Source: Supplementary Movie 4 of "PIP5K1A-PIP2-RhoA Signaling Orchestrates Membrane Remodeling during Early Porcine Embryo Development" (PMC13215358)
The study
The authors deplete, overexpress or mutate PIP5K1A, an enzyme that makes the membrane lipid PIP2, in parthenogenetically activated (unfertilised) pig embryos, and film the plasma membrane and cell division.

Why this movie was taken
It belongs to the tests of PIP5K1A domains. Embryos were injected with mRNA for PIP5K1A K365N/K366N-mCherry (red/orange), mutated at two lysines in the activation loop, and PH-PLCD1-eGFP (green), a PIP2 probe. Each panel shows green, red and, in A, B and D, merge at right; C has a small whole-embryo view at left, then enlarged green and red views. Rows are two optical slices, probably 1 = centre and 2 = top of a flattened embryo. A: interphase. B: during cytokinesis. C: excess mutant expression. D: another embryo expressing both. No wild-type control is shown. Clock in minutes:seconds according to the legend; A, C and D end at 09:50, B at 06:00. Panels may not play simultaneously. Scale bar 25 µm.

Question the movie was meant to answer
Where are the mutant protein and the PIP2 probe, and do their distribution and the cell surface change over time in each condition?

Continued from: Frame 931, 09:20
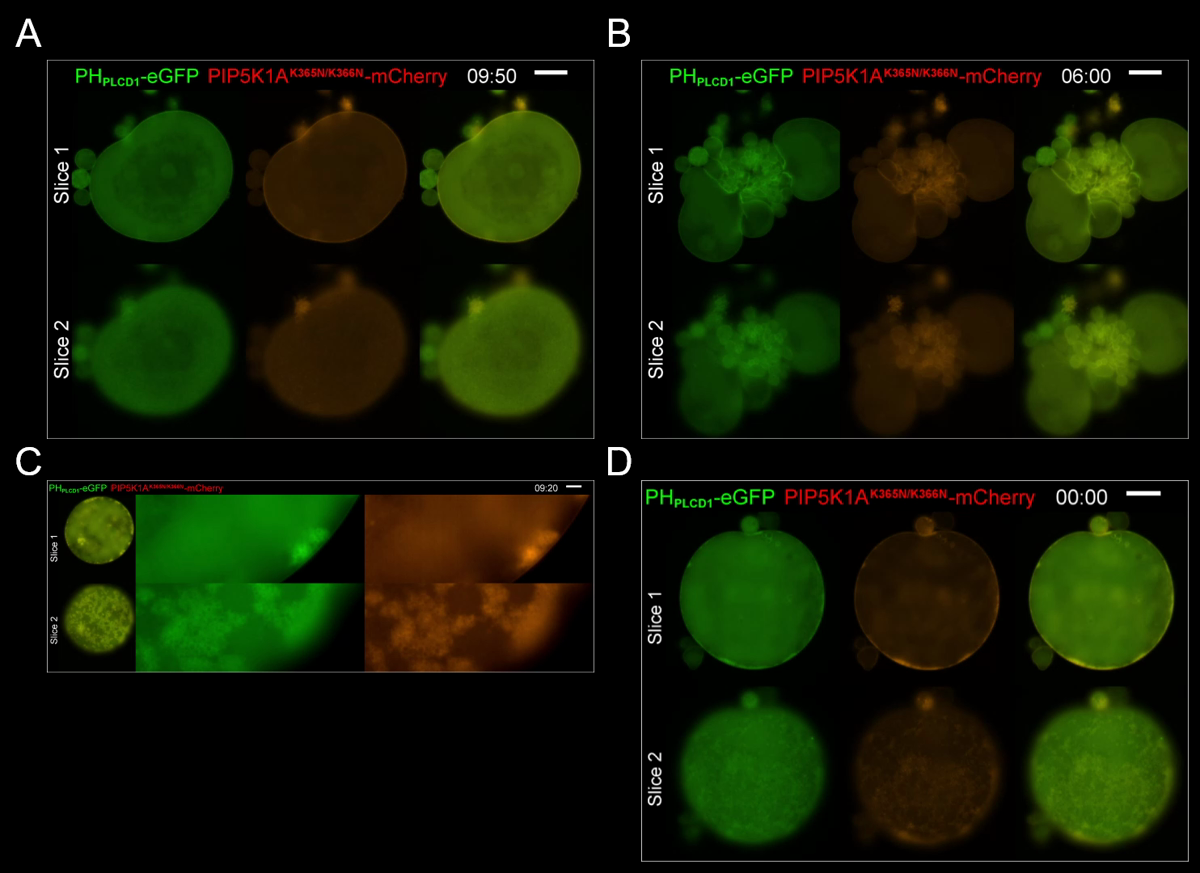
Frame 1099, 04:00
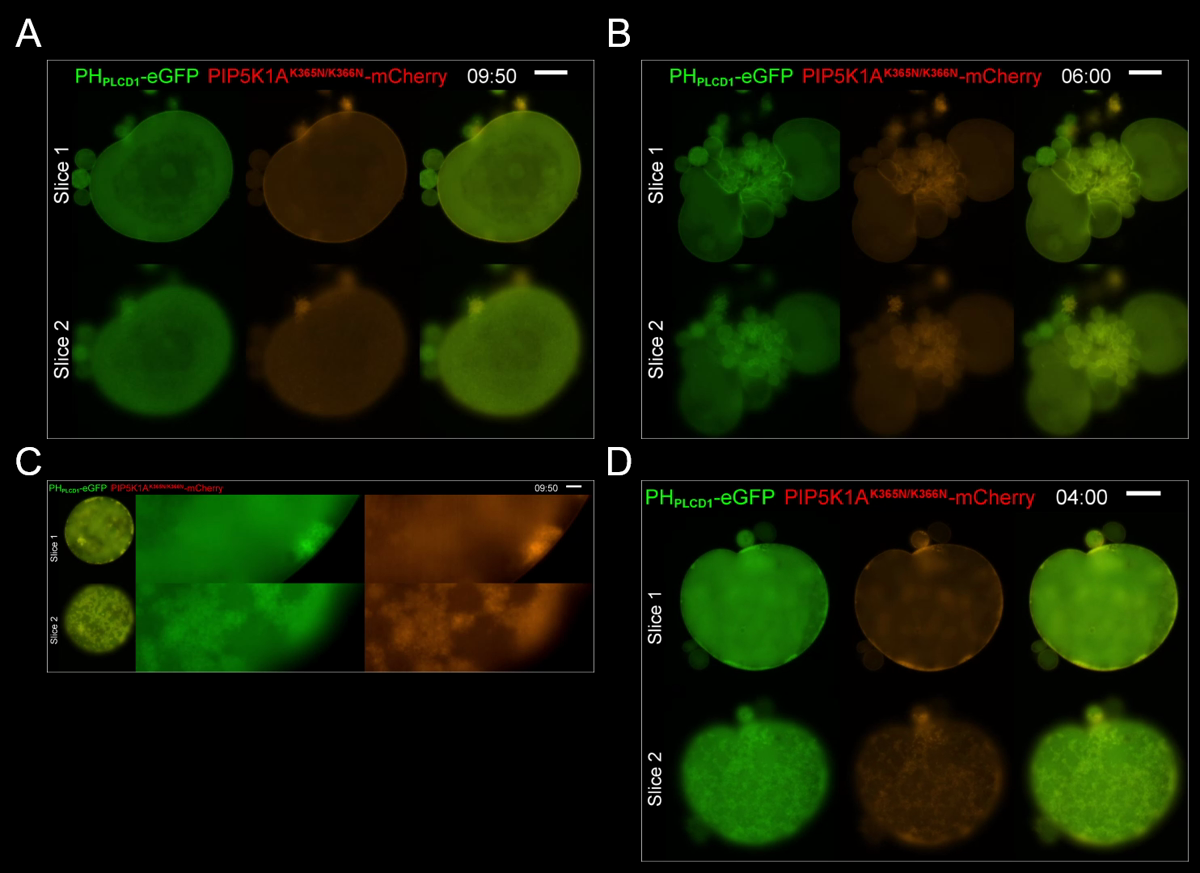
The embryo in D draws in its cortex beside the upper attached body, probably a polar body. The nearby surface flattens by 00:50, and the dent deepens to give a heart-shaped outline by 04:00. Local actomyosin contraction is the likely cause, perhaps the start of a one-sided cleavage furrow. No matching ingression appears opposite, and A formed a similar dent without dividing, so division is not established.

Both proteins glow inward from the dent, and over the upper surface patches gather beneath the attached body, with faint streaks toward it around 03:10. Contraction probably gathers slack membrane into folds there, although local PIP2 enrichment could contribute. Elsewhere, the uneven rim and surface patches persist. The PIP2 probe brightens throughout the cell more clearly than the mutant, suggesting continued probe translation rather than a specific rise in membrane PIP2.

C ends at 09:50 with its membrane islands retained and no furrow.

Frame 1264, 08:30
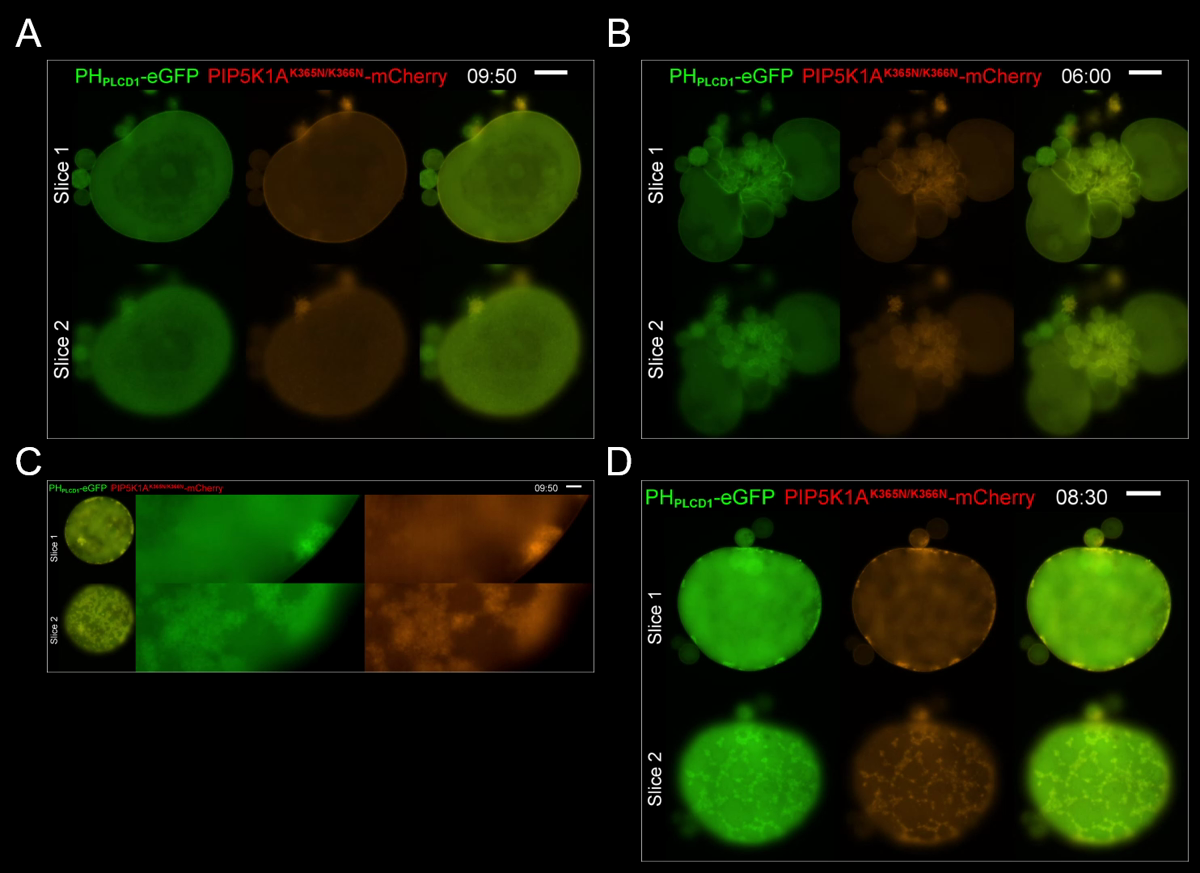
The embryo in D relaxes its dent without dividing, while its membrane patches sharpen and then merge into a coarser network. The ingression beside the attached body is already shallower by 04:40 and nearly gone by 06:10, leaving a flattened side that persists. So my suggested one-sided cleavage furrow now looks unlikely: a transient local actomyosin contraction fits better, although an aborted furrow cannot be excluded. The dense aggregate of both proteins beneath the attached body remains after the dent has gone, so it does not depend on that contraction.

Over the rest of the upper surface, distinct spots first become more numerous and brighter against their surroundings, until about 06:30. They then join into branched, star-like clusters and chains, separated by smooth areas poor in both the mutant and the PIP2 probe. The same clusters probably appear at the rim as discrete bright beads with fainter gaps. Because coarsening continues as the dent relaxes, local contraction is not needed to sustain it; folds or PIP2-rich domains probably merge as the cortical actin remodels, much as in C. Shared brightness still cannot separate stacked membrane from extra PIP2. Both proteins rise by about a third in the cell interior, as continued translation would produce, so more mutant accompanies the change.

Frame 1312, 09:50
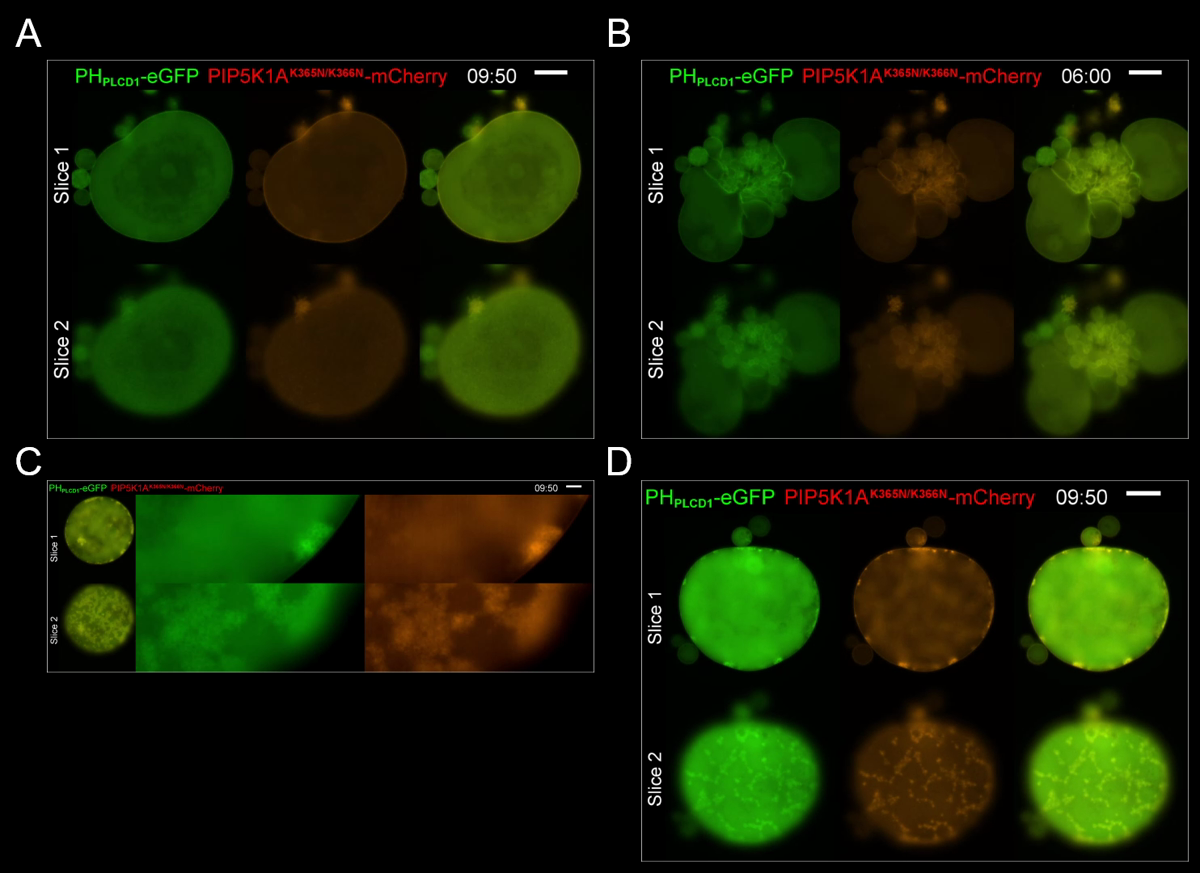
The embryo in D keeps consolidating its membrane patches without dividing. Over the upper surface, the mutant-rich network becomes fewer, larger clusters and longer beaded chains as small isolated spots disappear or join them, leaving wider areas poor in both the mutant and the PIP2 probe. The surface fraction occupied by patches hardly changes. At the rim, the beads likewise stand further apart. The change is gradual, and the flattened side beside the attached body persists with no new dent, with its aggregate still in place. Membrane or protein is therefore probably being redistributed into larger foci as the cortical actin remodels, rather than lost, although a small focus change could contribute.

All panels have now ended. Across them, the mutant stays at the membrane, as a smooth but fading rim in A and in shared patches with the probe in B, C and D. Patches form in both dividing and undivided cells, so cytokinesis is not required. Without a wild-type control, the mutation's effect on targeting or PIP2 production remains unresolved.

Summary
PIP5K1A makes PIP2, a lipid that regulates the actin cortex beneath the plasma membrane. In A, the interphase embryo keeps a thin, smooth but gradually fading mutant rim to 09:50 while the PIP2 probe stays mostly cytoplasmic. Its cortex becomes lopsided and its probable pronuclei rotate. At 08:20–08:40 the pair vanishes from view, for an unresolved reason, and a single central body appears and grows. B, very probably the same embryo later, loses that body from 02:20 as both proteins fill the centre, ruffles all round by 03:40, shows a probable nucleus in each half by 04:50, furrows from about then, and by 06:00 has two main lobes flanking a mass of folds and rounded bodies. Complete separation is not shown. In C, rising signal from both proteins accompanies the rim breaking into beads and a surface meshwork by 04:40, which gathers into large islands by 09:50 without division. In D, patches are present from the start. A dent deepens by 04:00 and is nearly gone by 06:10, leaving an aggregate beneath the attached body, while patches elsewhere sharpen, join into branched clusters, and consolidate into fewer, larger clusters and chains by 09:50. Actomyosin probably drives the shape changes and gathers slack membrane.

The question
The movie answers this partly. Localisation is fairly clear: the mutant remains at the membrane in every panel, smoothly in A (00:00–09:50) and in patches shared with the probe in B (03:40–06:00), C (04:40–09:50) and D (00:00–09:50). In A its rim excess over the adjoining cytoplasm falls from about 40% to 12% without that cytoplasm dimming. The probe is mostly cytoplasmic in A, but clearly marks the membrane elsewhere. The surface changes with time: little beyond reshaping in A, ruffles and division-plane folds in B, coarsening islands in C, and consolidating clusters in D. Whether the mutation weakens targeting or PIP2 production is not answered, because there is no wild-type or probe-only control, endogenous kinase may contribute, and stacked membrane can mimic PIP2 enrichment. In the study's control movie without added kinase, a dividing embryo also gathers bright probe-labelled folds beside its furrow, so such folds do not need the mutant.

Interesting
1. In C and D, initially fine patches become coarser structures without division, islands in one and clusters or chains in the other, separated by areas poor in both proteins. This could be self-reinforcing membrane and actin clustering. The pattern is clear, its cause uncertain, and the probe accumulates along with the mutant. Filming a lipid-independent membrane marker with an actin marker, at graded mutant doses and with actin inhibitors, would separate folding from PIP2 enrichment.

2. The probable pronuclei in A hold about 25% extra probe at the start but only a trace of extra mutant, which is gone by about 05:00. The smaller probe may simply enter and be retained, or bind nuclear PIP2. I am fairly sure of the difference, unsure of the reason. A PH domain that cannot bind PIP2, and eGFP alone, would test it.

3. D's dent forms and relaxes beside the attached body, probably a polar body, where A also dents, and D's aggregate persists there. The site may have a locally contractile cortex, or be pressed mechanically. Confidence is low with so few embryos. Imaging active myosin and removing the attached body would help.

